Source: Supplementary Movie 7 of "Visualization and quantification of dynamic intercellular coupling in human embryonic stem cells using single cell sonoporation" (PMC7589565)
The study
The authors attach RGD-coated microbubbles to cultured human embryonic stem cells (line H9) and apply a short ultrasound pulse (8 µs, 0.4 MPa), meant to make a brief pore in the membrane of a cell carrying a bubble (sonoporation). They use this to study communication between cells.

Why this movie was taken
It uses sparse cells rather than a dense colony, to examine the role of cell-cell contact. Cells are loaded with the calcium indicator fura-2. It is a single-panel pseudocolour image: hue encodes the 340/380 nm fluorescence ratio (reflecting free calcium inside the cell) and brightness follows the 340 nm signal. No colour key is printed. 20x objective, 37 °C; no scale bar. The printed clock runs from 0 to 613.87 s over 179 frames, on average about 3.45 s apart. The microbubble, the targeted cell and the moment of the pulse are not marked in the first and last frames.

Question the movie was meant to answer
Does the calcium signal change in any of the cells after the pulse, and if so in which cells, when and where within them?

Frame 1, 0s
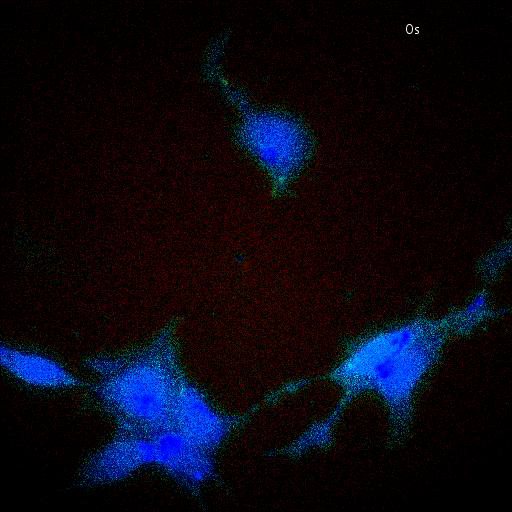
These human embryonic stem cells appear to be at rest, each holding free cytosolic calcium low. Cells generally do this by pumping calcium out across the plasma membrane and into the endoplasmic reticulum, against a roughly ten-thousand-fold gradient from the medium. A sonoporation pore would let calcium run down that gradient, and release from internal stores could amplify the rise. In dense stem-cell colonies, gap junctions can pass calcium or IP3 between neighbours, while ATP leaking from a wounded cell can reach cells it does not touch. Sparse plating helps separate these routes.

Here one cell sits alone with a long, thin process, several cells form a tight cluster with a spindle-shaped neighbour beside it, and another small group reaches toward the cluster through a slender process. Whether that process forms a working junction cannot be seen.

The fura-2 ratio is fairly uniform across the cell bodies, probably near the low end of the scale, though no key confirms this. One flank of the small group reads slightly differently, perhaps modestly higher calcium; the speckled ratio in thin margins is unreliable because little dye lies there. Compact patches in several cells may be nuclei or trapped dye. No calcium wave is evident, and the target cell cannot be identified yet.

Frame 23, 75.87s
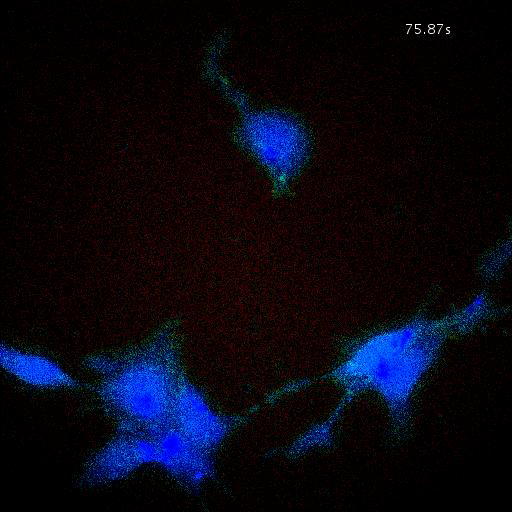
The cells keep cytosolic calcium steady over these 76 seconds, so calcium leaking in and being pumped out appear balanced. The fura-2 ratio shows no sustained rise in the lone cell, the cluster, its spindle-shaped neighbour or the group at the far end of the slender process, and no front crosses from cell to cell. Mouse embryonic stem cells can show spontaneous calcium oscillations driven by release from the endoplasmic reticulum; none is evident here, although a very brief spike could be missed.

An open pore would normally raise calcium within seconds, so the pulse has probably not been delivered yet, though one that failed to porate a cell would look the same.

The higher-ratio flank of the small group does not spread; it shrinks by roughly a fifth while the margin there draws in very slightly. That argues against a signal building there. It fits either local calcium settling or the cytoplasm of that wedge-shaped margin slowly thinning and withdrawing. The low-ratio patches persist, as expected of nuclei or dye-filled compartments. Otherwise process and cell outlines are essentially unchanged, giving a quiet baseline.

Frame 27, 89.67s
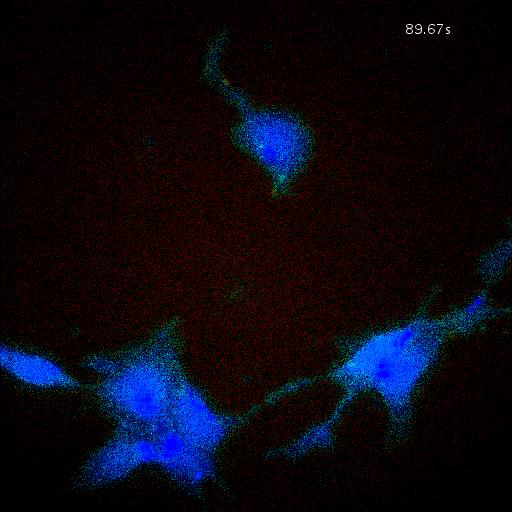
The cells still hold cytosolic calcium at its resting balance. Over these 14 seconds the fura-2 ratio shows no sustained rise in the lone cell, the cluster, its spindle-shaped neighbour or the small group, and nothing travels along the slender process. The slightly higher ratio on the small group's flank only flickers, without building or spreading inward. Opening calcium channels or releasing stores usually lifts the whole cytosol for several seconds or longer, so sampling every 3.45 s should catch most such responses, though not the briefest local puffs.

No cell yet behaves as though its membrane has been breached: none shows an abrupt calcium rise, dye loss or retraction. The pulse has therefore probably still not come, or has not opened an effective pore. A faint patch appears in the cell-free space only at the end; it is probably something drifting through the medium, and with no responding cell nearby it is not evidence of a released signal.

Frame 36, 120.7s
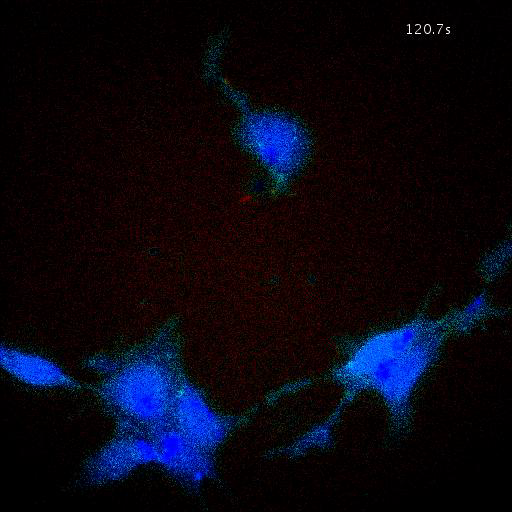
The attached cells still keep cytosolic calcium at its resting balance: the fura-2 ratio stays steady in the lone cell, the cluster, its spindle-shaped neighbour and the small group. What moves is something loose in the medium. A small body enters beside the cluster at about 100 s and crosses the cell-free space to the lower tip of the lone cell within about 20 s, far faster than a stem cell crawls. It is probably a dye-bearing cell fragment or debris carried by flow; a stray bubble is less likely unless it fluoresces.

Its paired high- and low-ratio spots probably arise because it moves between the two excitation exposures, so they do not report calcium. The lone cell shows no rise as it arrives, and whether it sticks is unclear. A speck where two cluster cells meet reads slightly higher than its surroundings, as it has since the start, and does not spread, so it is a standing local difference and gives no evidence of intercellular signalling or of a pore.

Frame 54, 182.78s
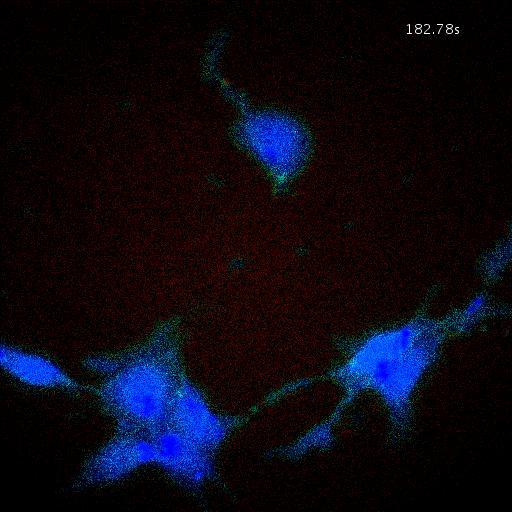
The stem cells are still holding calcium at rest. Through another 62 seconds the fura-2 ratio shows no sustained rise in the lone cell, the cluster, its spindle-shaped neighbour or the small group, so there is still no sign of an effective pore or a spreading signal.

The drifting body did not stick to the lone cell, which settles the earlier doubt. It passes that cell by 131 s and leaves the field at about 162 s, slowing as it goes. Its paired high- and low-ratio spots draw together as it slows, supporting a motion artefact rather than calcium. The lone cell shows no response to this close passage or to whatever flow carried it.

The slender process and the small group's thin margin look fuller in the last frame, but the cell-free background brightens with them, so this is not cytoplasm spreading. Across the interval the small group does the reverse: its higher-ratio flank goes on shrinking and its edge draws in slightly toward the cell body, probably slow retraction of that margin. The higher-ratio speck between two cluster cells persists without spreading, more like a fixed local difference than a signal.

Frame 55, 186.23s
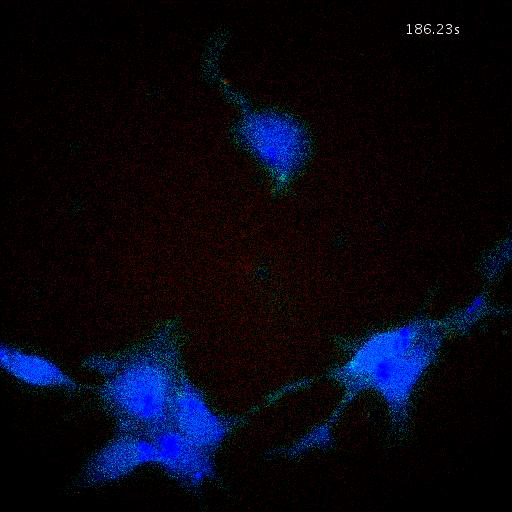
The stem cells still hold cytosolic calcium at rest. Over this single 3.45 s step the fura-2 ratio does not rise in the lone cell, the cluster, its spindle-shaped neighbour or the small group, and no signal enters the slender process. The higher-ratio spot at the small group's edge stays in place without spreading inward.

The thin margins of the lone cell, cluster and small group, along with the process, all dim together, as does the cell-free background. Simultaneous loss in unconnected cells is better explained by an illumination or background fluctuation than by retraction or dye leak.

Faint specks between the cells sit in different places in the two frames, probably loose particles in the medium. A pulse could jolt such particles, but without a cell response they do not show that one was delivered.

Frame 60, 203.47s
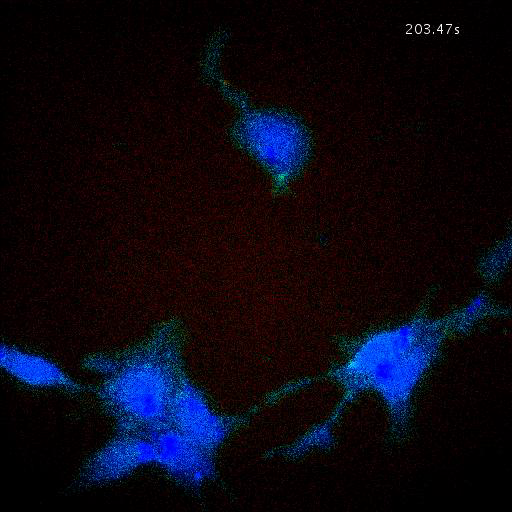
The stem cells keep cytosolic calcium at its resting balance for another 17 seconds. The fura-2 ratio shows no sustained rise in the lone cell, the cluster, its spindle-shaped neighbour or the small group, and no signal moves along the slender process. The small group's higher-ratio flank looks a little stronger at the end, but it stays confined to the edge while the adjacent cell body is unchanged, so this is within its earlier flicker.

The thin margins of the lone cell, cluster and small group read more strongly again, without advancing. This joint recovery in unconnected cells fits a focus or illumination fluctuation and argues against dye having leaked through a pore, since lost dye would not return.

One faint particle drifts unevenly through the cell-free space toward the small group, probably carried by weak flow. No attached cell responds to it, and there is still no evidence of an effective pulse.

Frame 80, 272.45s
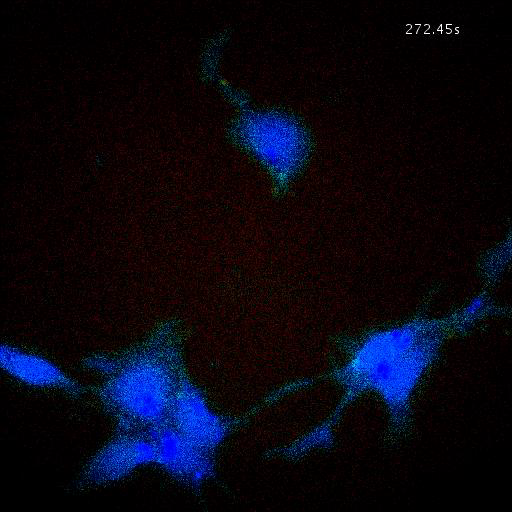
The stem cells hold cytosolic calcium at its resting balance for another 69 seconds. The fura-2 ratio shows no sustained rise in the lone cell, the cluster, its spindle-shaped neighbour or the small group, and no signal travels along the slender process. The cell bodies keep their dye and outlines, so there is still no sign of an effective pore. By now the quiet baseline exceeds four minutes, which makes frequent spontaneous calcium oscillations unlikely here, although rarer ones remain possible.

One slow change is real: the small group is drawing in the wedge-shaped margin from which the slender process leaves. The broad higher-ratio flank of the first frames has shrunk to about half, leaving a spot that sits farther inward along the edge. The margin's own dye signal falls as it withdraws, so slow retraction or thinning is more likely than calcium release, which would raise the ratio. Faint particles still appear and vanish in the medium, with no response from the attached cells.

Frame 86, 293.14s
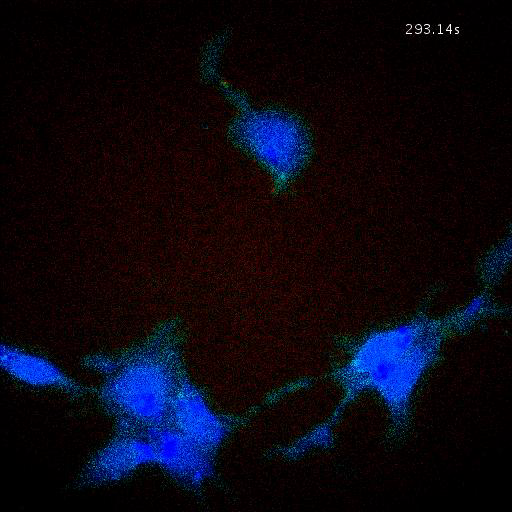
The stem cells hold cytosolic calcium at its resting balance for another 21 seconds. The fura-2 ratio shows no sustained rise in the lone cell, the cluster, its spindle-shaped neighbour or the small group. Their dye-filled bodies also keep their outlines, so no cell yet behaves as though it has an effective pore.

The slender process reads slightly higher and patchier at the end, and the small group's flank and the speck between two cluster cells also look a little stronger. A similar shift in the process appears near 283 s and fades by the next sample. Nothing travels along the process, and the cell bodies at either end stay unchanged, so this is not a calcium signal passing between them. The thin margins hold little dye, so small background or focus fluctuations can shift their ratio without any change in calcium.

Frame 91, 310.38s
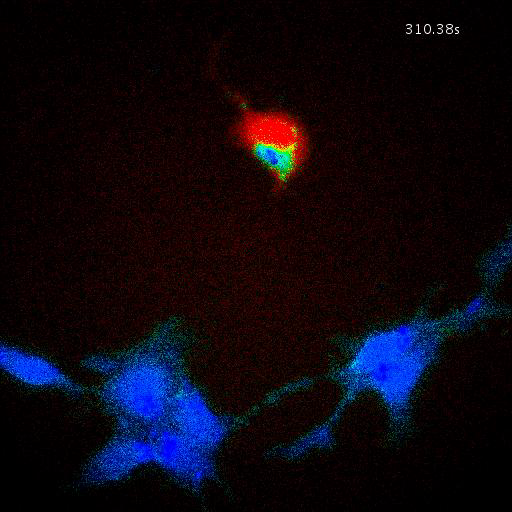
The lone cell has been porated and calcium is flooding its cytosol. The printed mark puts the ultrasound pulse at 300.04 s, so the long quiet stretch was indeed baseline. The cell is still at rest in that frame. By 303.49 s the fura-2 ratio is high along its thin process and rising at the adjoining flank, with only a slight rise across the rest of the body. By 306.94 s the rise has swept through most of the body, and it reaches the top of the scale across the upper part by 310.38 s.

This order suggests entry on or near the process, with diffusion inward. The front is not perfectly smooth: at 306.94 s a narrow arc just inside that flank still reads lower than the mid-body beyond it. Dye trapped in organelles along the arc could cause this, or store release deeper in the cell could have run ahead. The process also dims to roughly two thirds of its resting signal, perhaps because dye leaks out there, which would make its ratio less reliable.

The lower-body patch lags while the rim and tip around it rise, so it probably holds dye trapped in organelles rather than marking a stalled front. The cluster, its spindle-shaped neighbour and the small group stay at rest, so no signal has reached cells lacking contact so far.

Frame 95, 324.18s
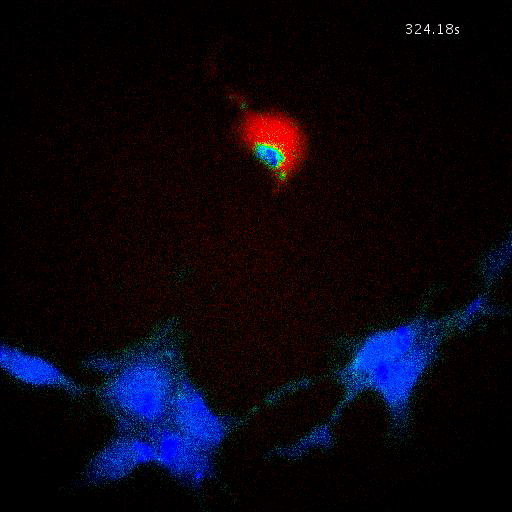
The porated cell has filled with calcium and now holds near the top of the scale, so its pumps have not visibly begun to win: 24 s after the pulse the fura-2 ratio has not clearly fallen anywhere in the body. The rise finishes spreading along the far flank and toward the lower tip by about 317 s, then changes little. The upper body sits at the top of the scale, where the dye or the display is probably near its limit, so calcium could be climbing or already easing unseen. Whether the pore has resealed cannot be told from this plateau.

The low-ratio patch shrinks from its edges until about 317 s, leaving a compact core that persists. My earlier note therefore needs refining: its margin was late-responding cytosol, while the stable core, which was the lowest-ratio part of the body before the pulse too, still fits dye trapped in organelles. A nucleus is less likely: calcium crosses the nuclear envelope without measurable delay in hippocampal neurons (PMC1950097), although that is disputed for some other cell types.

The cluster, its spindle-shaped neighbour and the small group stay at rest. Any ATP released has not visibly triggered them, though it may be too dilute or still on its way.

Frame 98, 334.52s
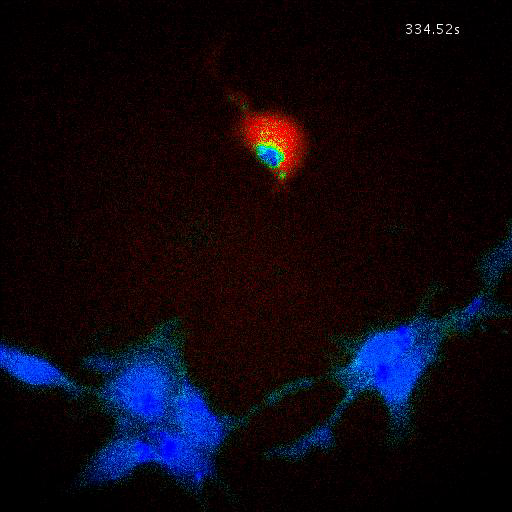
The porated cell shows the first hint that calcium removal is overtaking entry. About 31 to 34 s after the pulse, the fura-2 ratio slips just below the top of the scale at scattered points in the mid-body, most clearly beside the low-ratio patch, whose intermediate fringe widens slightly. The rim stays high. The drop is small but builds over the last two samples, so it is probably a real start of recovery, pending later frames.

If so, the pore has probably narrowed or resealed. In other cells, calcium entry itself triggers membrane repair, after which plasma-membrane pumps and uptake into the endoplasmic reticulum clear the excess. An early fall beside the patch could reflect nearby stores, but the thin rim is a poor comparison because the high-ratio background contributes more there.

The cluster, its spindle-shaped neighbour and the small group remain at rest, still with no sign of a diffusible signal triggering them.

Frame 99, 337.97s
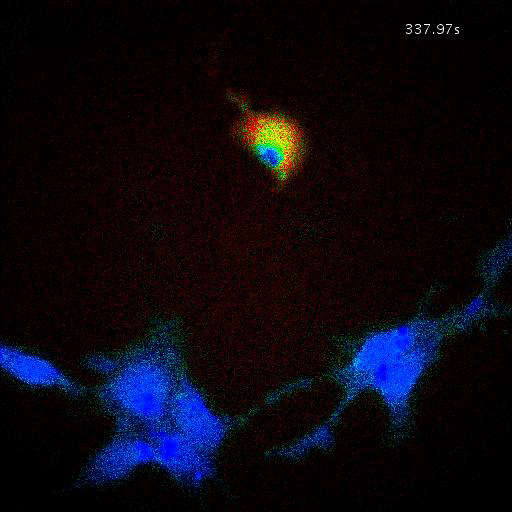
The porated cell is now clearly clearing calcium: removal has overtaken entry through its mid-body, confirming the recovery only hinted at before. Within one 3.45 s step, about 38 s after the pulse, the fura-2 ratio in the mid-body drops from near the top of the scale to intermediate values. The fall looks abrupt partly because near-saturated dye hides the first part of a decline, so calcium may have been falling earlier.

The decline is deepest around the low-ratio patch and spreads up through the rounded mid-body. The whole rim lags at about the same level: the shoulder beside the process, the far flank and the lower tip all have slipped only a little. So the pattern does not point to one spot of continuing leak near the process. Uptake by stores packed in the cell centre could lower calcium there first, while background inflates the ratio in the thin, dye-poor rim. The body keeps its outline and much of its dye, which fits a pore that has largely resealed, with pumps and store uptake probably restoring the balance.

The cluster, its spindle-shaped neighbour and the small group remain at rest.

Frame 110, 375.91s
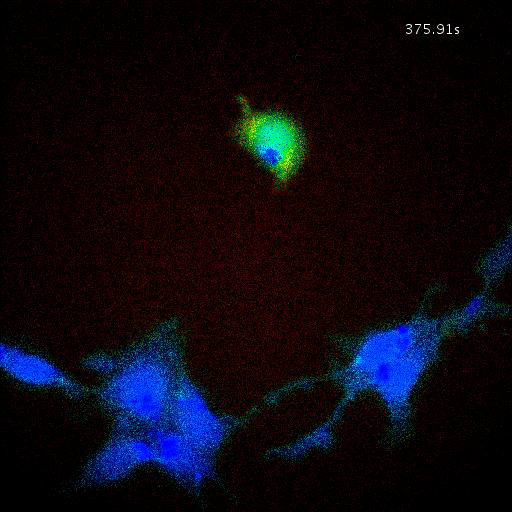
The porated cell keeps lowering its calcium, but recovery is slowing and incomplete 76 s after the pulse. The fura-2 ratio falls quickly through the body until about 345 to 352 s, then more gradually, and the mid-body still reads well above the resting neighbours. Pumps slow as calcium drops, so a tapering decline is expected; a small residual leak or mitochondria releasing calcium they took up could also hold the level up.

The rim follows the mid-body down but stays higher, most of all at the lower tip, probably partly because thin edges hold little dye. Within the shoulder, however, a patch reads higher than equally bright cytoplasm on the far side, so slower clearance or a lingering leak near the process is possible there.

The cell largely keeps its body outline while losing its process in two ways. The far part fades where it lies, to less than a third of its signal before the pulse, as expected if dye drains from it. The near part pulls back: its tip moves toward the body by about a sixth of the body's width and the bent segment straightens into a short stub. Calcium-triggered breakdown of the process cytoskeleton is a likely cause.

The other cells remain at rest, with no delayed response to a diffusible signal.

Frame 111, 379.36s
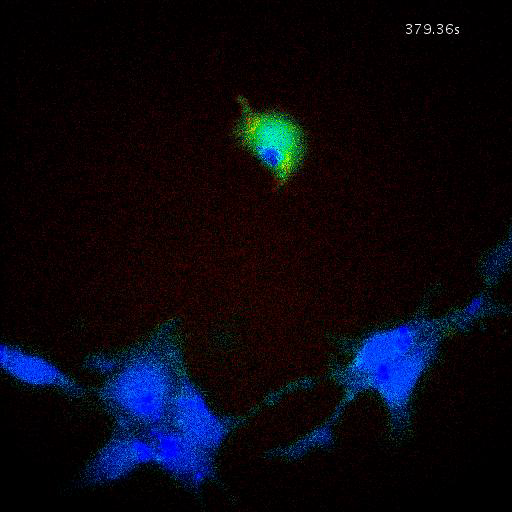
The porated cell stays in the slow part of its recovery, with no measurable further clearance over this single 3.45 s step. Its fura-2 ratio remains intermediate through the mid-body and higher at the shoulder and toward the lower tip, and the small mottled differences there are within frame-to-frame noise. At 79 s after the pulse, entry and removal are therefore close to balance, probably with pumps working slowly against a small remaining leak or mitochondrial release. The process stub and the low-ratio core are unchanged, so no new dye loss or retraction shows.

The cluster, its spindle-shaped neighbour and the small group remain at rest. The small group's flank spot looks slightly broader, but it flickered like this before the pulse and does not spread inward, so it is not a delayed response. A faint patch beside the cluster is probably another particle drifting in the medium, and the nearest cells do not react to it.

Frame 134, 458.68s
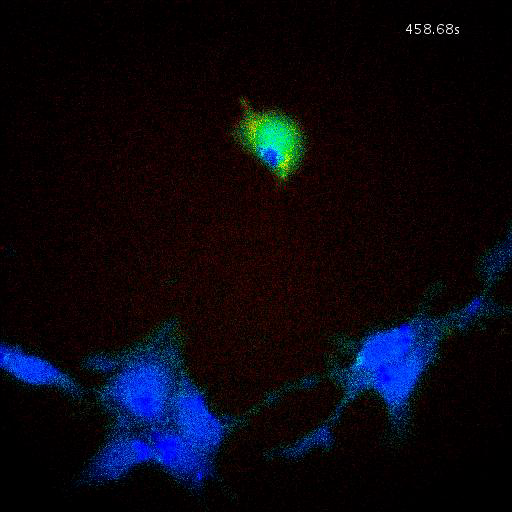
The porated cell has stalled in a partly recovered state, with cytosolic calcium still raised almost 160 s after the pulse. Its fura-2 ratio makes no further descent toward the resting level of its neighbours; after about 430 s the mid-body, shoulder and rim all drift slightly upward together. Pumping and entry must therefore be nearly balanced at a new, higher level, probably because a small leak persists, store-operated channels have opened or injury has weakened the pumps. Mitochondrial release now seems less sufficient by itself, since working pumps should eventually clear a limited store. Dye loss could nudge the ratio upward in the thin rim, where the high-ratio background weighs more, but the mid-body keeps its brightness.

The cell keeps its compact body and low-ratio core, so it has not ruptured or lost most of its dye. Its process stub shortens a little more, and the lower tip fades.

The cluster, its spindle-shaped neighbour and the small group remain at rest. The small group's margin goes on drawing in, its flank spot becomes compact, and two rounded swellings stand out along the slender process as the stretch between them thins. This margin was withdrawing before the pulse, so it is probably ordinary remodelling rather than a response to the porated cell, and the ratio does not rise with it.

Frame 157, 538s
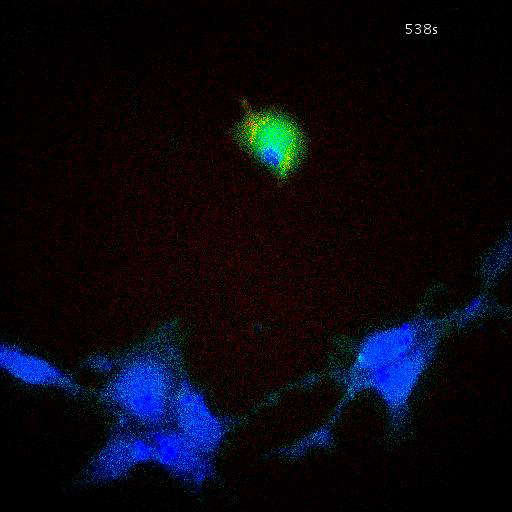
The porated cell is not recovering further: 238 s after the pulse its cytosolic calcium remains raised and is probably creeping up. The fura-2 ratio in the mid-body shifts gradually from the lower to the middle part of its intermediate range, and the shoulder beside the process stub, the far flank and the lower tip all read a little higher too. Such a slow climb, without a new jump, fits a small persistent leak or store-operated entry slightly outpacing tired pumps, rather than a second rupture. Slow dye loss, which gives the high-ratio background more weight, could produce the same drift in the thin rim. It explains the mid-body less well, because its dye signal stays level and far above background, so a true calcium rise is likelier there. The low-ratio core persists and the cell keeps its outline, so gross membrane integrity holds.

The cluster, its spindle-shaped neighbour and the small group stay at rest, and nothing travels along the slender process. Nearly four minutes is ample time for a strong diffusible signal to arrive, so any released ATP was probably too dilute, degraded or ineffective on these cells.

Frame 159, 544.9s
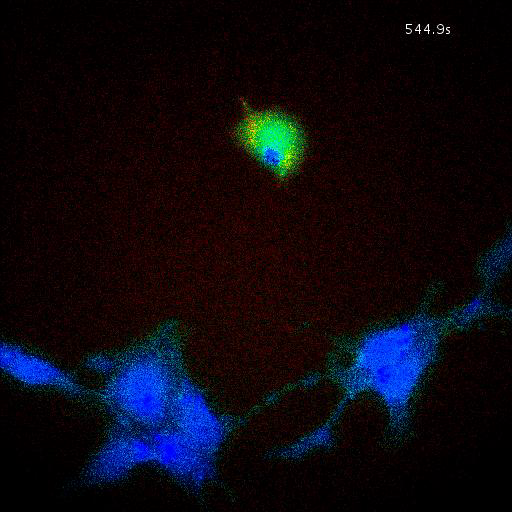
The porated cell holds its raised calcium almost unchanged over these 7 seconds, so entry and removal remain nearly balanced about 245 s after the pulse. Its fura-2 ratio stays intermediate in the mid-body and higher at the shoulder and toward the lower tip, with only frame-to-frame mottling. The slow climb suspected earlier is too gradual to test over so short a step. The process stub and low-ratio core also persist, showing no new rupture or abrupt dye loss.

The cluster, its spindle-shaped neighbour and the small group remain at rest. The small group's flank spot looks more diffuse in the last sample, but the cell-free background brightens in that same sample and the adjoining cell body keeps its low ratio, so this is an illumination or background fluctuation rather than a calcium signal. A faint particle drifts through the cell-free space toward the small group, probably carried by flow, and no cell responds.

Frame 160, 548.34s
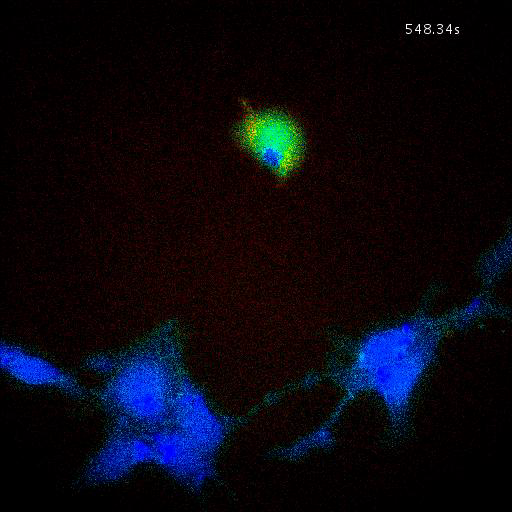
The porated cell holds its raised calcium essentially unchanged about 248 s after the pulse, so entry and removal still balance well above the resting level. Its fura-2 ratio stays intermediate in the mid-body and higher at the shoulder, and the process stub and low-ratio core persist, giving no sign of renewed rupture or further clearance.

The cluster, its spindle-shaped neighbour and the small group remain at rest, and no signal moves along the slender process. The small group's flank spot is compact again after looking diffuse one sample earlier, and the cell-free background has dimmed back with it. The quick, field-wide reversal confirms that the diffuse look did not come from calcium or from movement of the cell edge. The particle seen near the small group is no longer visible, and its passage provoked no calcium response in these cells.

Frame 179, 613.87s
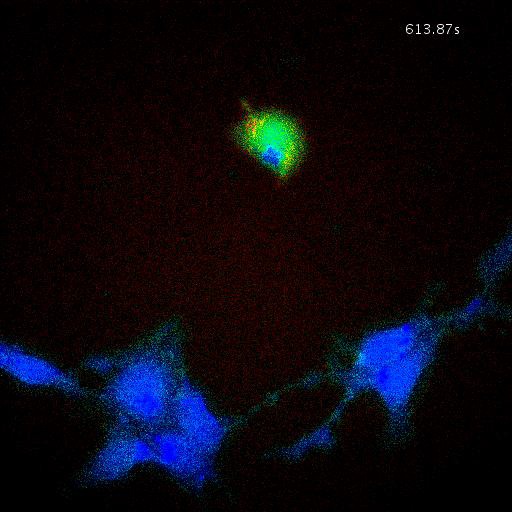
The porated cell ends the movie still unable to restore resting calcium, 314 s after the pulse. Its fura-2 ratio stays intermediate in the mid-body and higher in the shoulder and rim. The earlier upward creep nearly levels off over this last minute, so calcium appears to be settling at a new balance rather than running away. A small lasting leak or store-operated entry could hold it up, and weakened pumps would do the same. The outline, stub and low-ratio core persist and the mid-body keeps its dye, so the cell has not burst, although its long-term survival remains unknown.

The cluster, its spindle-shaped neighbour and the small group stay at rest, and the slender process carries no signal. The small group's margin keeps drawing in and the process keeps its two swellings, both without a rise in ratio. A faint patch passes beside the cluster near 579 s, probably a drifting particle, and draws no response.

Across the movie, only the lone cell responded. This fits a need for contact, but a single trial without a touching neighbour cannot show that gap junctions are the route, or exclude ATP acting at shorter range.

